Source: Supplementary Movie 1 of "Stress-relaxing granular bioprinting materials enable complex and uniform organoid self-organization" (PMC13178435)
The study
The authors use a fine nozzle to extrude very dense cell suspensions ("slurry bioinks", tissue-like density, at least 10^8 cells per ml) directly into a bath of soft matrix, as spheroids or cylinders, and test how the properties of the bath affect printing and later tissue self-organization.

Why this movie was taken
It is part of the description of pure Matrigel (reconstituted basement membrane, liquid when cold, gelling as it warms) as a printing bath. The caption gives 4 °C; the related text describes extruding while Matrigel warms from 4 °C to room temperature, so the exact temperature course in this movie is unsure. Single greyscale panel, no labels. The paper describes real-time imaging during printing on an inverted microscope; the imaging mode, cell type, any fluorescent marker and frame interval are not stated for this movie. Scale bar 1 mm (whole field about 2.2 mm wide).

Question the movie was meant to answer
What happens to the shape and position of a dense cell slurry during and after its extrusion into pure Matrigel?

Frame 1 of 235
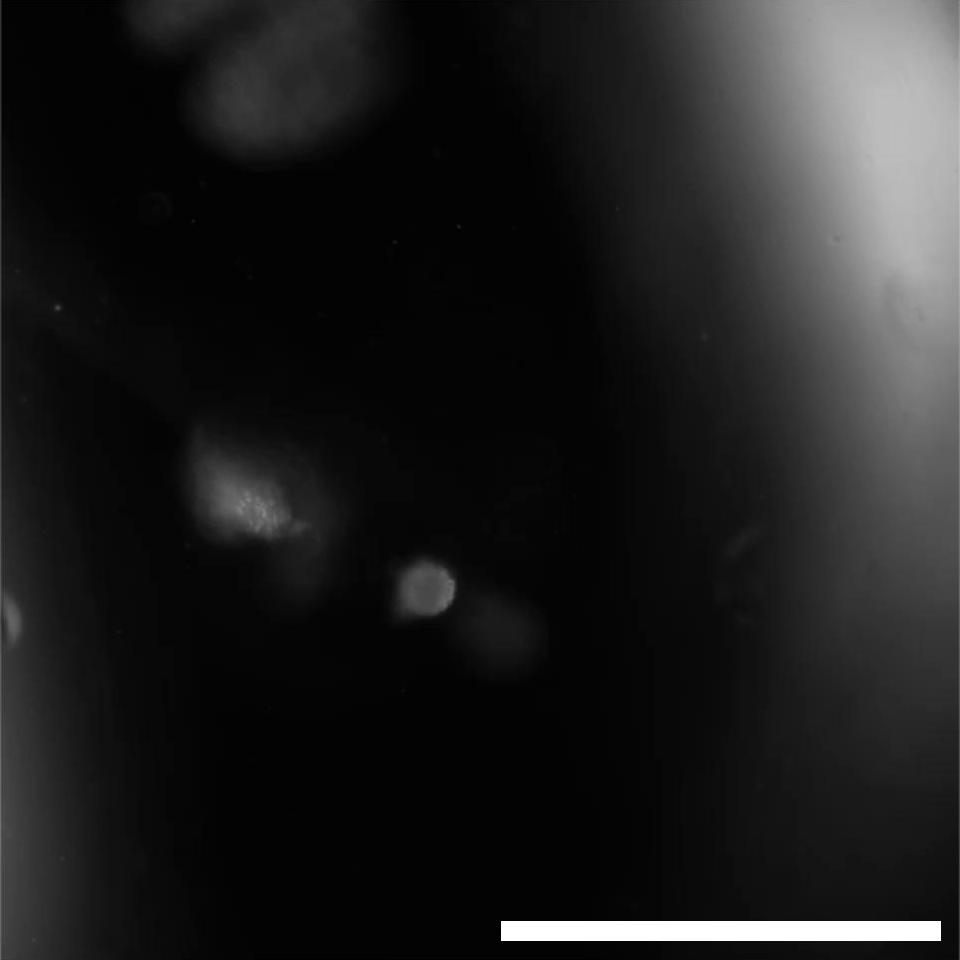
The system is a cell slurry packed at nearly tissue density, pushed from a fine nozzle into Matrigel, a reconstituted basement membrane rich in laminin and collagen IV. When cold, Matrigel is a viscous liquid; as it warms, its proteins assemble into a network that can hold cells in place and offers laminin ligands for integrins. A freshly printed slurry has only weak cell–cell adhesion, because cadherin contacts take minutes to hours to strengthen, so at first its shape depends mostly on the bath. If Matrigel has not gelled, it has little or no yield stress, and the slightly denser cells should sink, drift or be dragged along by the nozzle; if it has gelled, the moving nozzle may tear it. The movie tests which of these happens.

At this moment several bodies already lie at different depths in the bath. A granular, irregular mass roughly 0.2–0.3 mm across is probably packed cells, its grains being individual cells or small clumps. Nearby, a sharp disc about 0.13 mm wide could be a small printed spheroid or the nozzle tip seen end-on; its motion should decide. The larger blurred bodies are out of focus, perhaps earlier deposits. One frame cannot show whether anything is flowing or settling.

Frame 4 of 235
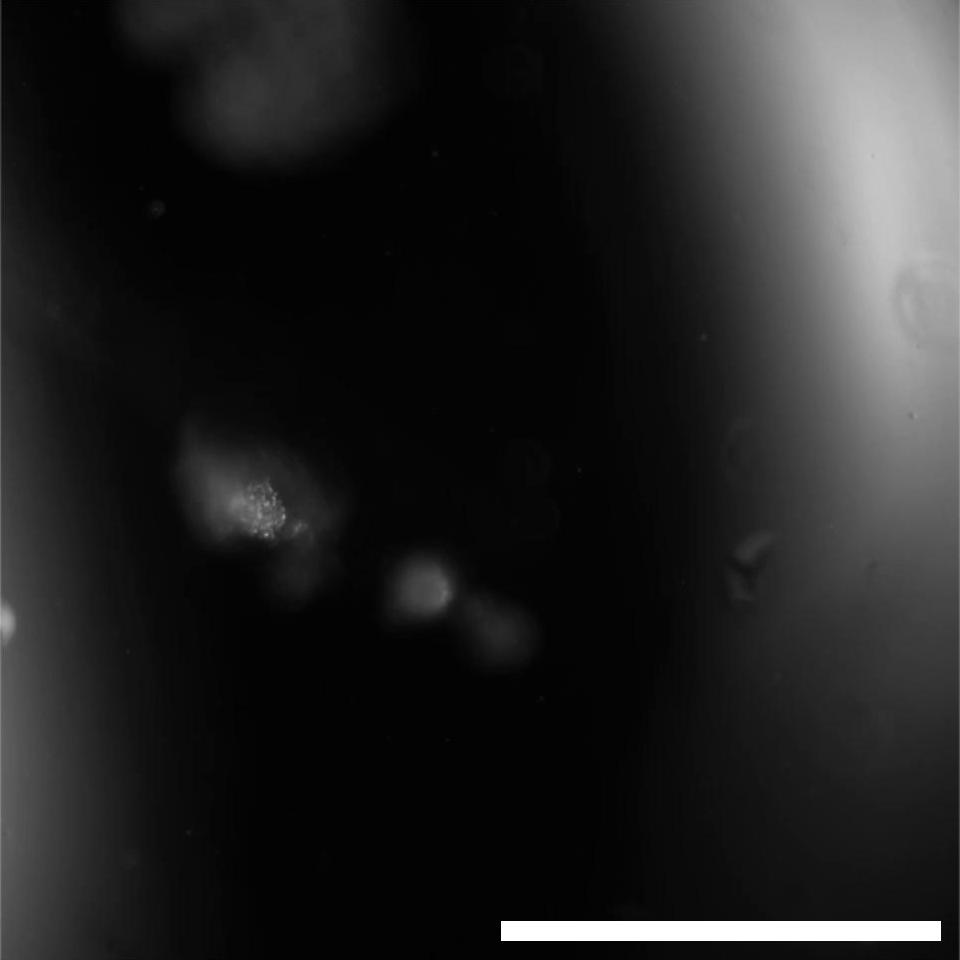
The cell bodies hold their sideways positions over this interval, so the bath shows no measurable lateral flow and the nozzle drags nothing across the field. What changes is depth. The granular mass now resolves into distinct grains, probably individual cells or small clumps, and the lump beside the disc becomes better defined, while the disc loses most of its crisp rim and the farthest mass blurs further. Such opposite changes in bodies that stay put are most simply explained by refocusing through the bath. Joint sinking through a fixed focal plane could look similar, so these frames neither show nor exclude settling.

The granular mass, disc and neighbouring lump lie roughly along one line at different depths. They could be pieces of a single slurry strand slanting through the Matrigel, or separate deposits. The disc has not moved, which leaves spheroid versus nozzle tip unresolved. Neither active extrusion nor gelation is evident yet.

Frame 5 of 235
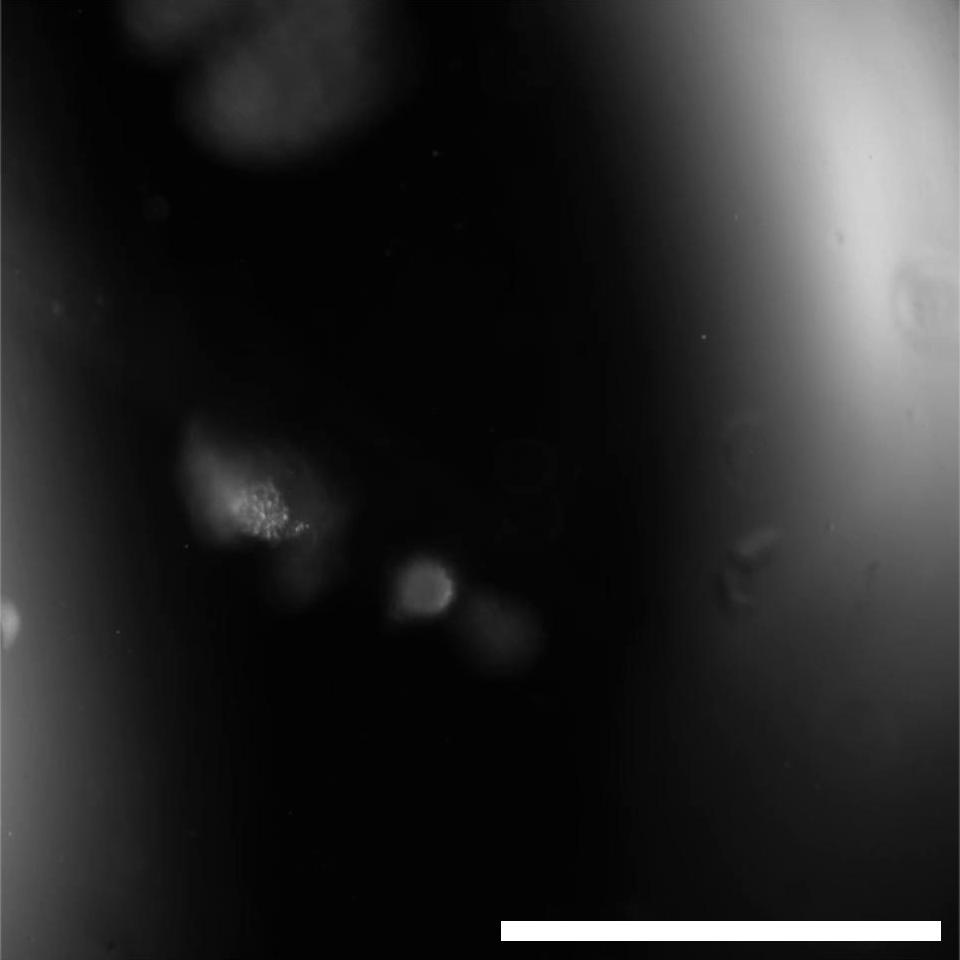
The printed bodies stay where they were over this interval, with no visible spreading, breakup or joining. The granular mass keeps its outline and its cluster of resolved grains, and the large deposit at the far edge keeps its two-lobed form.

The disc has regained part of its sharp rim while its neighbouring lump has faded, reversing the previous change. Slurry denser than the bath should sink one way only, so this reversal weakens the joint-sinking explanation and favours a moving focal plane. Slow settling could still be hidden beneath the refocusing.

Holding position is what gelled Matrigel would produce, but viscous, ungelled Matrigel could also slow the cells enough to look still over so short a span, and the frame interval is unknown. Extrusion is not visible, and the disc could still be a spheroid or the nozzle tip.

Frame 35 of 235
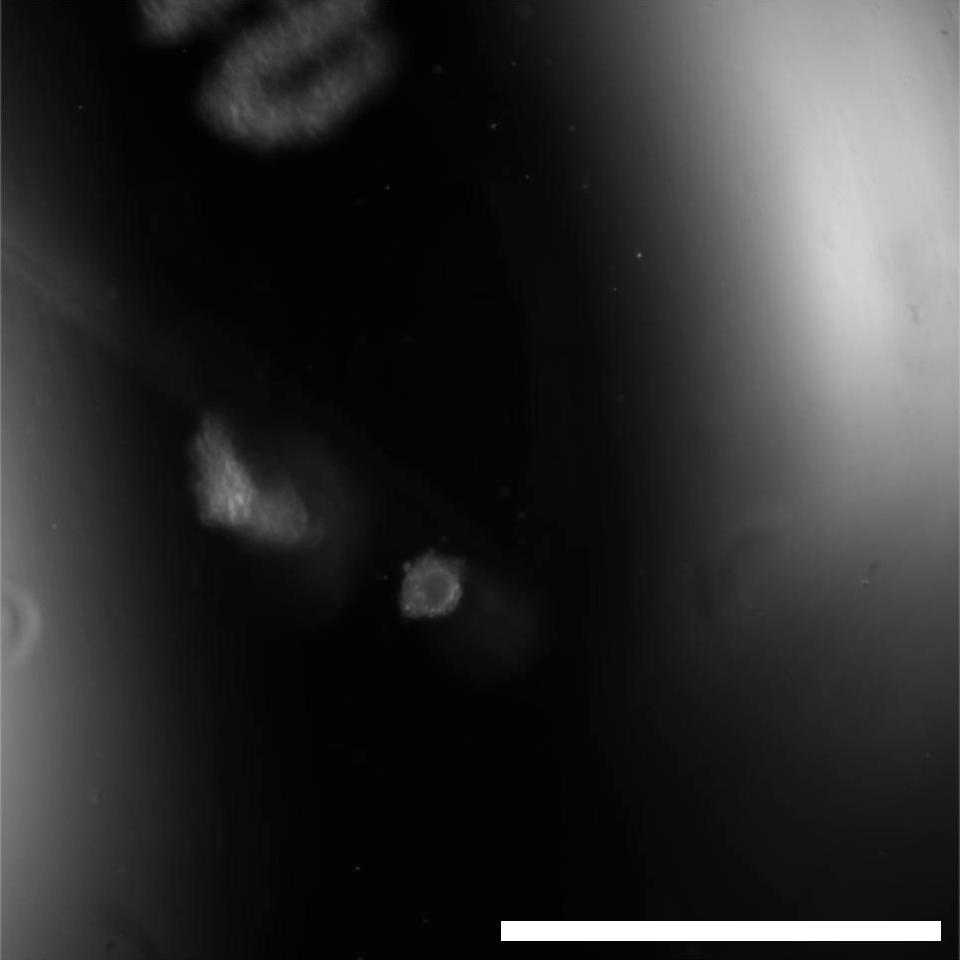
The cell deposits keep their shape and place while the focal plane sweeps through them and back: partway through, they briefly regain almost the same appearance as before. One-way sinking cannot produce that return, so any settling here is too slow to see. Small specks in the surrounding Matrigel also hold their positions, so the bath itself is not flowing. This fits a gelled or very viscous matrix, though it cannot say which.

Deeper focus now reveals the deposits' form. The granular mass includes a bent, elongated strip, and the far deposit is a loop of grains about 0.4 mm long around a darker centre. These are probably strands of slurry that folded as they left the nozzle, but a cell-poor core is also possible.

The disc has a ragged granular collar around a smoother centre, which could be cells clinging to the nozzle tip or a hollow printed body. A faint, straight-sided band runs beside the deposits, perhaps the nozzle shaft or its track. No extrusion is visible.

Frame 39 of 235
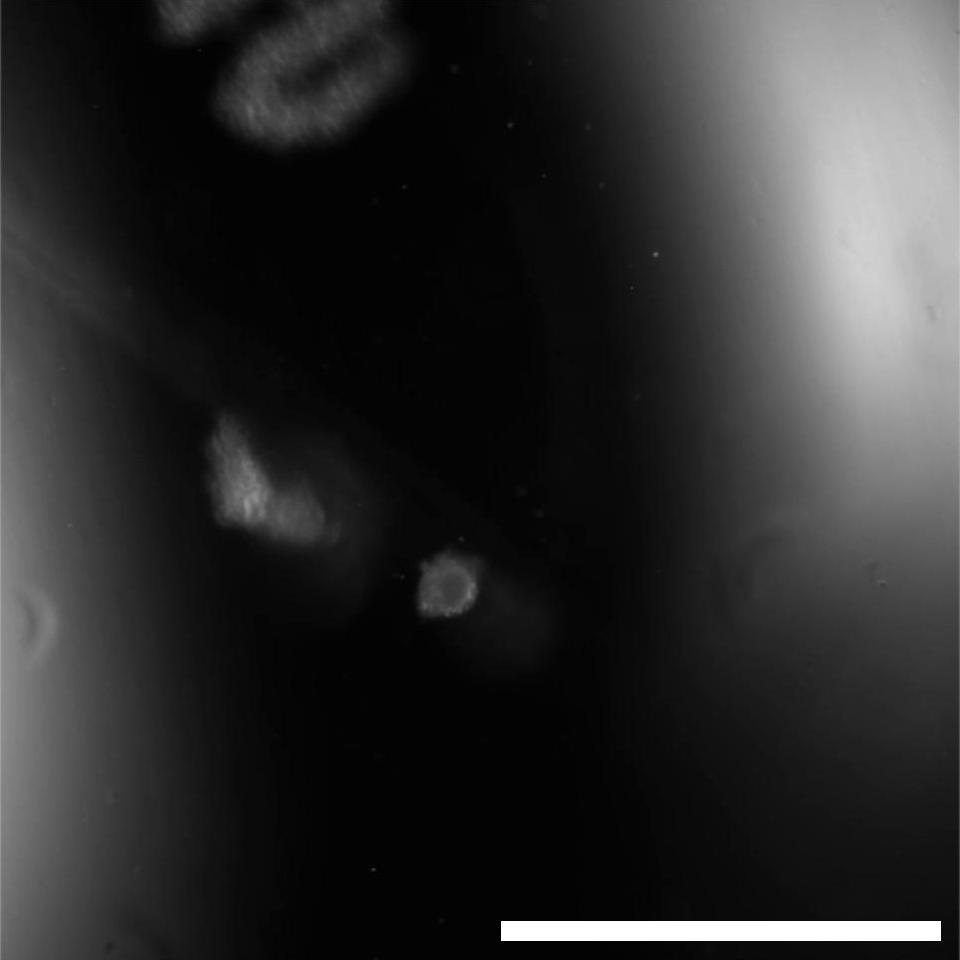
The deposits and the surrounding Matrigel move together as one rigid unit, so the cells are not flowing through the bath. The granular mass, the looped deposit, the disc, the faint band and the scattered specks all shift sideways by about 35–40 µm. They are still at first, shift mostly in one abrupt step, then move a little further. Bodies that lie at different depths keep their spacing, whereas flow in a liquid bath would probably carry some farther than others. Repositioning of the dish under the microscope is the simplest explanation, although sliding of the whole bath is not strictly excluded.

The bent strip and the loop's darker centre stay intact, so the slurry neither lags behind nor deforms during this small shift. That fits gelled or viscous Matrigel, but it is a weak test. The disc moves with the deposits, which favours a body embedded in the matrix over a nozzle fixed to the microscope; a nozzle carried with the dish remains possible.

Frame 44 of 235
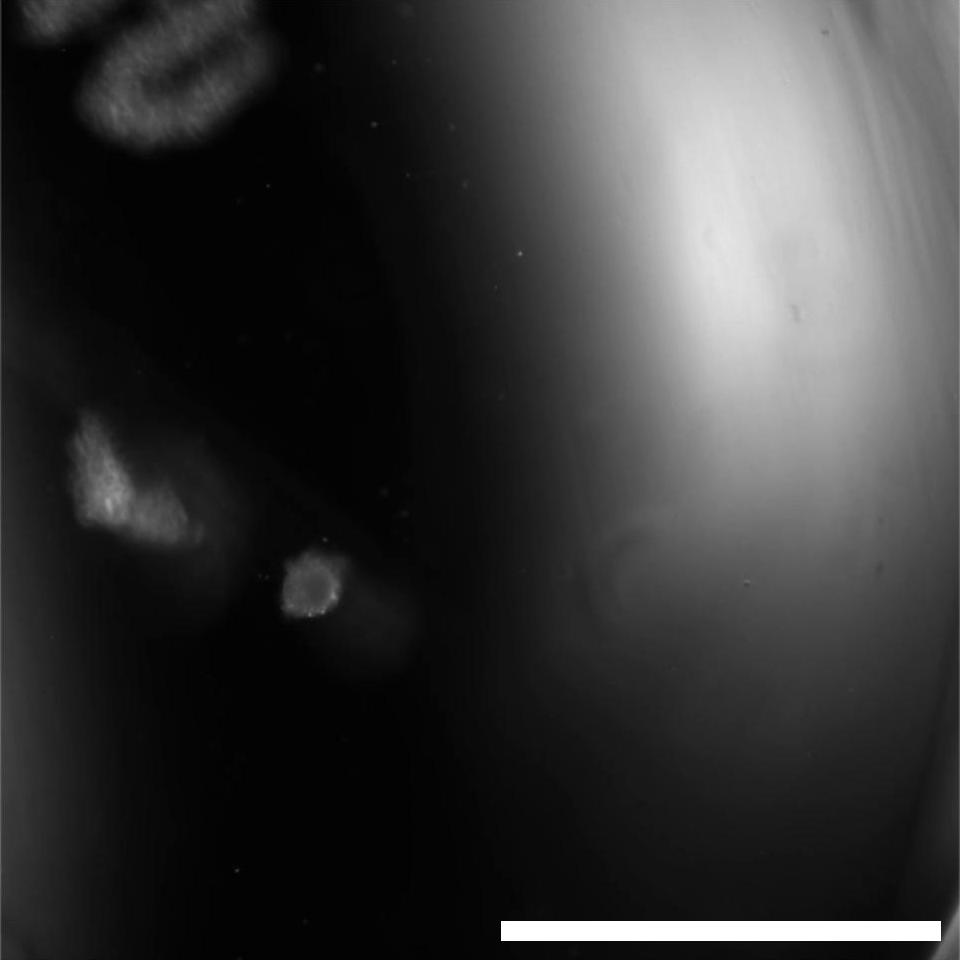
The cells and Matrigel again travel as one unit, now about 0.3 mm, roughly eight times farther than before. The bent strip, the looped deposit, the disc with its faint neighbour and the scattered specks move at near-constant speed for three frames, then slow almost to a stop, keeping their spacing throughout. A curved, streaked boundary, probably the dish wall or Matrigel margin, enters with them. Shared motion of cells, bath and boundary strengthens repositioning of the whole dish over flow within the bath.

The slurry shows no trailing, shear or detached cells through the start and stop, but moving everything together barely loads the matrix, so this cannot separate gelled from merely viscous Matrigel. The disc and faint band also travel along, which favours a printed body and a track left in the matrix, though a nozzle carried with the dish is still possible. Extrusion is not visible.

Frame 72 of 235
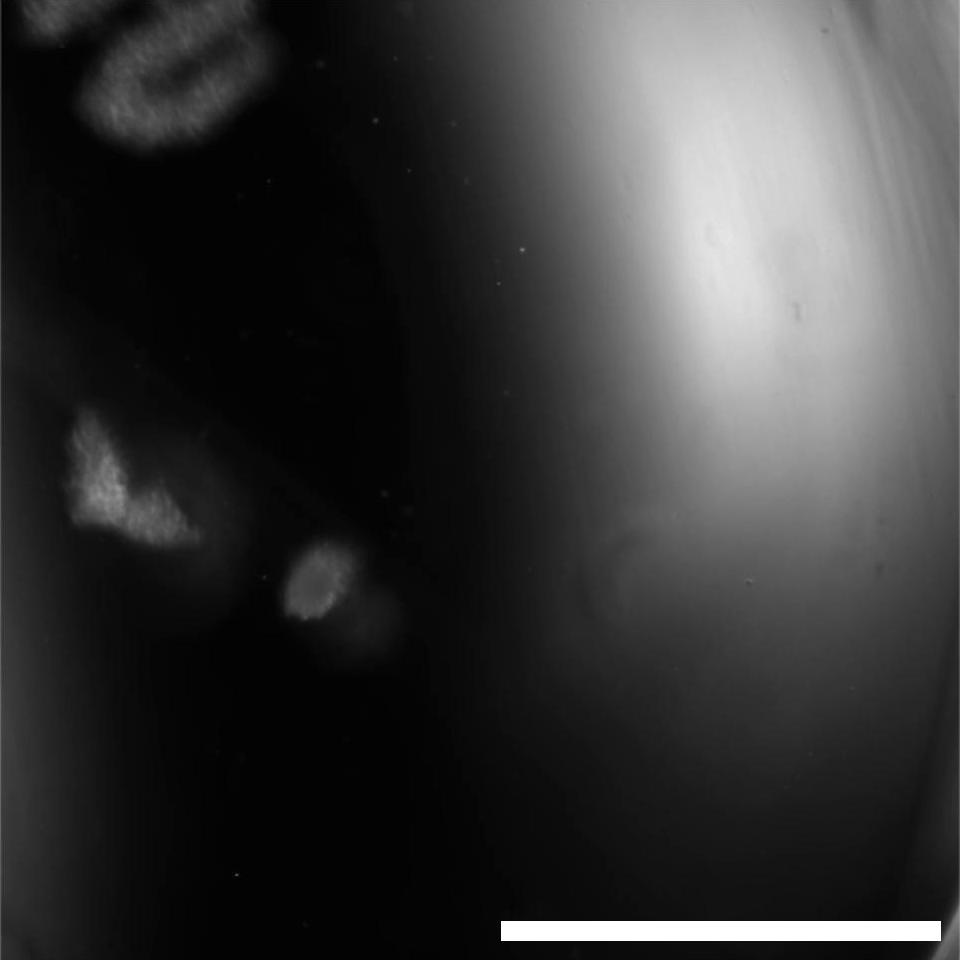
The cell deposits now sit nearly still while one of them slowly changes its apparent form. The disc, almost round at first, gradually becomes an oval: its far side extends about 25 µm obliquely past the blurred neighbouring lump, roughly at right angles to the line joining the two, while the near edge barely moves and the bright grains on its rim fade. The lump becomes more compact, and the bent strip sharpens slightly without separating into its parts. The loop does not move.

This gradual, one-way change could be an upright or slanted cell body tipping or sinking through a fixed focal plane, which liquid Matrigel would allow, or focal drift revealing a different section of it. The lump's sharpening would also fit sinking toward that plane. Real deformation of soft slurry is possible too. Specks in the bath shift by only about 10 µm, not all in the same direction, so slight creep of the matrix is possible, but defocus could contribute. The change of outline favours a cell body over the rigid nozzle tip, though an angled tip is not excluded. No extrusion, dispersal or fusion is visible.

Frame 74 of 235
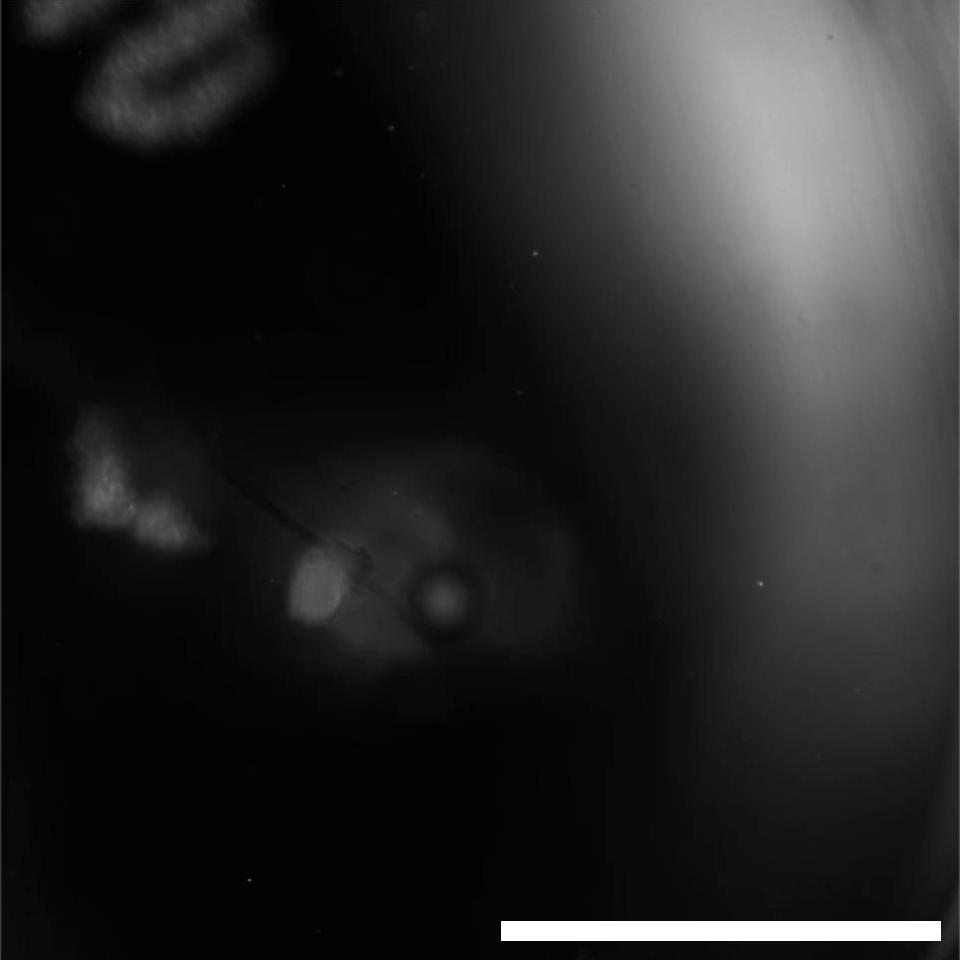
The bath is disturbed for the first time: specks in the Matrigel jump about 25–40 µm in one step, while the bent strip and disc move less than about 10 µm and the loop hardly at all. Unequal displacement means the matrix is shearing relative to the cell deposits rather than the whole dish moving. The deposits probably lie in a slower layer, perhaps near the dish floor.

In the same step, a round body about 0.17 mm across, dark-rimmed with a bright centre, appears beside the disc within a faint halo. It is probably the nozzle arriving end-on, which would also explain the changed light across the bath: in the paper's Supplementary Movie 2 the printing nozzle looks like such a dark ring and changes the light in the same way each time it arrives. An air bubble is less likely. This makes the disc more likely a printed cell body than the tip.

A thin dark line runs past the disc toward it, along the earlier faint band. It could be a tear or old nozzle track, as gelled Matrigel might retain, or an optical edge. The strip's two arms look more separate, though refocusing could do that. No slurry visibly emerges.

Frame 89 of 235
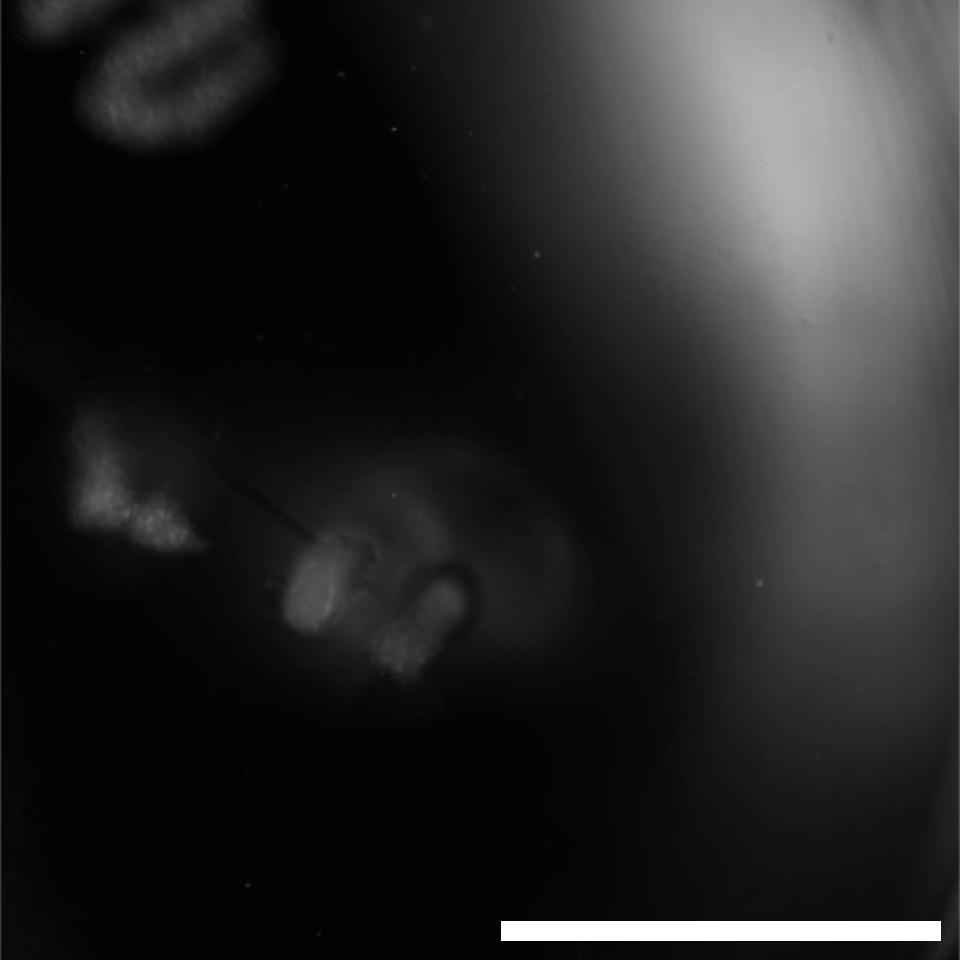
The cell slurry now visibly emerges for the first time, which supports the reading of the dark-rimmed round body as the nozzle end-on and makes a bubble unlikely. A faint mass appears beside the opening, quickly becomes granular, then joins the opening as a short, continuous strand reaching about 0.2 mm from the nozzle's centre. Most of the advance comes early; afterwards its front nearly stalls.

The nozzle stays in place, yet the cells leave to one side instead of swelling evenly around it. The bath is therefore probably not confining them symmetrically. Slurry could be following a weak path, such as a tear in partly gelled Matrigel or an old deposit's track, or slumping in still-liquid Matrigel. The strand sharpens as it appears, so movement toward the focal plane is possible too.

Specks elsewhere shift by only about 10 µm, so displacement stays mostly local. The neighbouring oval body lengthens slightly and shows a bright seam, probably from slow sinking, pressure or focus. The loop is unchanged.

